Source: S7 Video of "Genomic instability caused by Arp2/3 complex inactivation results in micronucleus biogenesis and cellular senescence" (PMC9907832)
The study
The authors use mouse tail fibroblasts (lacking p16Ink4a/Arf) with a floxed Arpc2 gene. Adding 4-hydroxytamoxifen (4-OHT) activates CreER and deletes Arpc2, which encodes a core subunit of the Arp2/3 complex, an actin nucleator ("iKO" cells); DMSO-treated "Flox" cells are the controls. They ask how the complex affects the genome and the cell cycle.

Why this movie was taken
It is one of several recordings made to follow chromatin in living Flox and iKO cells. This one shows an iKO cell, imaged about 1-2 days after 4-OHT was added, while ArpC2 is being lost. The cells express histone H2B-GFP, which labels chromatin (shown in grey; brighter means more signal). Single panel, widefield epifluorescence, 20x objective, 35°C, one image every 12 min; 21 frames, so about 4 h if every time point is included. No clock or scale bar is visible in the two frames seen. Parts of neighbouring labelled nuclei appear at the lower edge.

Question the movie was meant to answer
How do the shape, arrangement and number of the H2B-GFP-labelled chromatin bodies in this cell change, if at all, over the recording?

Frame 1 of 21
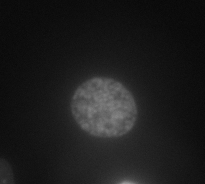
This fibroblast is in interphase, or at most approaching mitosis: its H2B-GFP chromatin fills one rounded-oval nucleus with a smooth edge, and no separate chromatin body lies beside it. H2B-GFP is built into nucleosomes, so its signal maps DNA packing. The chromatin is mottled, with denser patches among paler pockets, some of which are probably nucleoli that exclude DNA. Discrete condensed chromosomes are not resolved; the coarse texture could fit G2 or very early prophase, but widefield blur prevents a firm call.

In a normal division, chromatin condenses, the nuclear envelope breaks down, the spindle aligns and separates sister chromatids, and each set is enclosed in a single daughter nucleus. Chromosomes or fragments left behind can form micronuclei. The Arp2/3 complex nucleates branched actin, which drives protrusion at the cell edge; in other work, it also contributes to DNA-break repair and to actin around mitotic spindles. Here ArpC2 is being depleted after 4-OHT, though the remaining protein is not visible. Without p16Ink4a/Arf, these cells lack important brakes on proliferation, so they may still divide while losing the complex. The experiment asks whether this single, intact chromatin mass stays whole, divides cleanly or yields extra bodies.

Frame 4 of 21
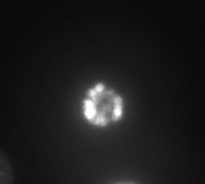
The cell has entered mitosis and, by about 36 min, is in prometaphase, with its chromosomes gathered in a ring. The chromatin first condensed inside a still-smooth nucleus, becoming coarsely granular as in prophase, so the opening frame was probably late G2 or earliest prophase. Within the next 12 min the nuclear outline was lost, implying envelope breakdown, and compact chromosomes lay in four uneven lobes around a paler middle. They have since drawn inward into a tighter ring, its H2B-GFP brighter because the same DNA is packed into less space.

Spindle microtubules capturing kinetochores probably drive this gathering. In other cells, chromosomes commonly form such a ring around the early spindle, seen here roughly end-on. The separate lobes and two heavy sides could instead reflect a multipolar spindle, but the poles are unlabelled. Condensation before this ordered gathering argues against apoptotic fragmentation. No separation of sister chromatids is evident, and no isolated fragment is resolved.

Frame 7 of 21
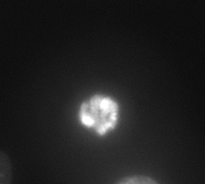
The cell is still held in prometaphase at about 72 min, roughly 48 min after its nuclear envelope broke down, with no metaphase plate and no sister separation. Its chromosomes keep changing places without settling: the ring became angular around two paler spaces, rounded up again with a notch in its rim, and now the middle has largely filled with chromatin while two dense clumps sit on opposite sides. The whole mass hardly shrinks, so this is rearrangement rather than further compaction.

Many cultured mammalian cells reach anaphase within about 20–40 min of envelope breakdown, so this cell seems slow. Unattached kinetochores are probably keeping the spindle assembly checkpoint on, blocking the anaphase-promoting complex. The two spaces modestly favour a multipolar or unstable spindle, since chromosomes can surround each pole, but a tilting bipolar spindle could look similar. Whether ArpC2 loss causes the delay cannot be judged from one cell. All resolved chromatin remains in one cluster.

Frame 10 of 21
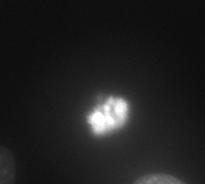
The cell remains arrested in a prometaphase-like state at about 108 min, some 84 min after envelope breakdown, and its chromosomes still form neither a single plate nor two separating sets. They first gathered into a large dense clump joined to an open arc, then into two heavy clumps bridged by dimmer chromatin around a gap. That gap has now partly filled with smaller clumps. Because the two heavy groups stay linked and do not move steadily apart, this is not a clear anaphase.

Spindle forces are probably still moving the chromosomes without giving all of them stable two-sided attachment, which would keep the checkpoint active. The branched arrangement fits a multipolar or unstable spindle, though a tilted bipolar one remains possible. A faint patch appeared just outside the main mass at 96 min and persists beside it, perhaps an unaligned, out-of-focus chromosome or fragment. If it stays apart at mitotic exit, it could become a micronucleus.

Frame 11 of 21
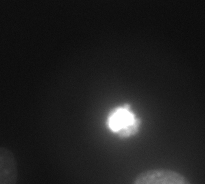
The chromosomes have abruptly drawn together into one compact mass at about 120 min, some 96 min after envelope breakdown, ending the open, branched arrangement. The two heavy groups and the gap between them are gone. The chromatin body is about 12% smaller than 12 min earlier, and H2B-GFP saturates a single core covering roughly a third of it, with a dimmer crescent along one side and a small knob on its rim. The mass has also shifted further than the neighbouring nuclei, so the chromosomes or the whole rounded cell moved.

Spindle forces may finally have gathered the chromosomes, or the spindle may have turned so that chromosomes stack in depth; widefield blur and saturation hide which. The crescent could be chromosomes at another depth, even a set separating along the viewing axis, but no anaphase is resolved. Mitotic exit without segregation, or death with chromatin collapse, is also possible. The faint outlying patch is no longer separate; whether it rejoined or became the knob cannot be traced.

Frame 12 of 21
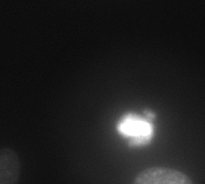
The chromosomes stay condensed in one mass at about 132 min, some 108 min after envelope breakdown, but the mass has lengthened from a rounded clump into a thick bar. Dimmer chromatin now flanks both long sides, and the rim knob has become a larger, fainter lobe, almost set apart at one corner.

The bar could be a crude metaphase plate seen nearly edge-on, with chromosomes still unaligned on either side, meaning the spindle has imposed more order than before. It could equally be chromosome groups overlapping in depth, including a poorly resolved anaphase; saturation hides any gap inside. Renewed reshaping without scattered round fragments makes death by chromatin collapse somewhat less likely. The mass has again moved farther than the neighbouring nuclei, probably because a rounded mitotic cell is loosely attached.

The lobe probably holds chromosomes, or a fragment, outside the main group. If left there at mitotic exit, it could form a micronucleus, but it still touches the mass.

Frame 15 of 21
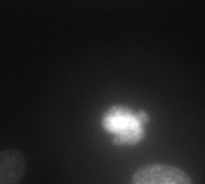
The cell is probably leaving mitosis now, with its chromatin starting to loosen while still joined in one lobed mass. At 144 min the bar had tilted but was still densely packed. By 156 min H2B-GFP had begun to dim at its margins, and by 168 min, some 144 min after envelope breakdown, saturation is confined to a core inside a broader, softer body. Neighbouring nuclei do not dim in step, so bleaching is an unlikely cause, though flattening or a change of depth could contribute.

Falling Cdk1 activity normally lets chromosomes decondense and envelope membranes re-form around them. Here that seems to be happening without any resolved anaphase, through either checkpoint slippage or a failed, perhaps multipolar, segregation. Two daughter sets overlapping in depth are still possible. The spreading makes chromatin collapse in a dying cell less likely.

The mass now has a large lobe, a second beside it and the persistent small knob, which may be enclosed as a nuclear bud or a micronucleus; none has separated yet.

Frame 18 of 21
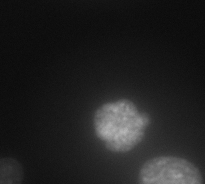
The cell has returned to an interphase-like state with its chromatin in one large, lobed nucleus, so mitosis probably ended without making two daughter nuclei. The dense core had shrunk to a small saturated spot by about 180 min, was only a brighter patch at 192 min and is nearly gone at 204 min, some 180 min after envelope breakdown. As it faded, the mass widened by about a third and its lobes merged into a mottled body with a firmer edge. The neighbouring nuclei kept their brightness, which strengthens the case for decondensation.

Nuclear import through a rebuilt envelope probably swells this nucleus, though the envelope is unlabelled. No boundary between two sets emerged as the chromatin spread, making overlapping daughters less likely. The summed H2B-GFP of this one body equals that of the opening nucleus within a few percent, whereas each daughter in the study's Flox movies carries about half. If all the replicated DNA stayed inside, the cell is now tetraploid; slippage and failed segregation remain indistinguishable.

The knob stood out on a narrow neck at 180 min, then broadened into a bud on the nuclear margin; whether it shares the main envelope or is a micronucleus pressed against it cannot be told.

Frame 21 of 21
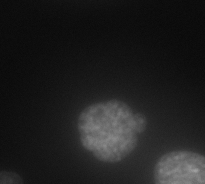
The cell finishes the recording with one large, lobed nucleus carrying a side bud, and this nucleus is still expanding as its chromatin loosens. Between 204 and 240 min it gains roughly 40% in projected area while its H2B-GFP dims by a little over a quarter and the last brighter patch fades into the mottling. The larger neighbouring nucleus hardly dims, and the summed signal here falls by only about 6%, so the same DNA is probably spreading through a growing nucleus, helped by import and by the cell flattening. A paler pocket emerging near one edge may be a nucleolus re-forming.

The bud has become rounder and the notch beside it deeper. It could be a nuclear bud or a micronucleus pressed against the main nucleus, and widefield blur cannot show whether their envelopes are continuous.

No second daughter nucleus has appeared, so this cell entered mitosis with one smooth nucleus and most likely left it with one misshapen, probably tetraploid nucleus. The study's two Flox movies each end in two smooth daughter nuclei, but attributing the difference to ArpC2 loss needs many cells of each kind.

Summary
Cells normally condense replicated DNA, attach chromosomes to a spindle, hold the checkpoint until attachment is complete, then separate sister sets into two nuclei. This ArpC2-depleting fibroblast began with one smooth nucleus (0 min), condensed its chromatin, and lost its nuclear outline by about 24 min. Its chromosomes formed a ring by 36 min but kept rearranging until 108 min without a settled plate, probably with unattached kinetochores keeping the checkpoint active. They drew into a compact mass at 120 min and a thick bar at 132 min, perhaps a crude plate. From about 156 min the chromatin loosened without a resolved anaphase, suggesting slippage or failed segregation. By 204 min it looked interphase-like, and at 240 min it formed one large, lobed nucleus with a side bud. Condensed mitosis thus lasted roughly 130 min, whereas the study's two Flox cells go from lost nuclear outline to separated sister sets in about 24–36 min, if filmed at the same interval. Orderly re-expansion argues against death. The spindle, envelope, actin and ArpC2 were not labelled.

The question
The movie answers partly. Shape changes clearly: one smooth oval (frame 1) becomes a ring and shifting clumps (frames 4–10), a compact mass and bar (frames 11–12), a loosening lobed body (frame 15), then a misshapen nucleus with a bud (frame 21). Number is less certain. One main body is present throughout, and no second daughter nucleus appears. A faint outlying patch was visible around frames 9–10, and the final bud could be a nuclear bud or an attached micronucleus, so the end count is one or two. Saturation and widefield blur around frames 11–15 could hide a brief separation. Two other iKO movies also end with one main nucleus after about two hours of condensed chromatin, one with a separate faint body beside it, but a third divides in two, so failure is not universal. A handful of selected cells cannot establish cause.

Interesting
1. The final nucleus keeps about 94% of the starting nucleus's summed H2B-GFP at about 93% of its area, whereas each Flox daughter carries roughly 40–45% of its mother's signal. Most replicated DNA therefore probably stayed together, making the cell tetraploid. Confidence is fairly high that no large share left, moderate for tetraploidy, because focus, bleaching and new H2B-GFP affect intensity. DNA staining after imaging would test it.

2. The two pale spaces and branched clumps (frames 5–10) could reflect a multipolar or unstable spindle. In NIH 3T3 and RPE-1 cells, inhibiting Arp2/3 reduces actin at centrosomes, impairs centrosomal spindle formation and blocks congression (PMC6520610), so a weak spindle is a plausible link, though unseen here. Confidence is low, since a tilted bipolar spindle could look similar. Labelled tubulin and centrosomes would distinguish these; a cyclin B1 reporter and faster confocal imaging would help separate slippage from failed anaphase.

3. The bud probably descends from the rim knob seen from frame 11, suggesting that poorly gathered chromosomes were packaged at the nuclear edge. Confidence is moderate for this lineage, low for its link to the earlier patch. Lamin staining would test envelope continuity; centromere and γH2AX staining would help distinguish whole chromosomes from damaged fragments.

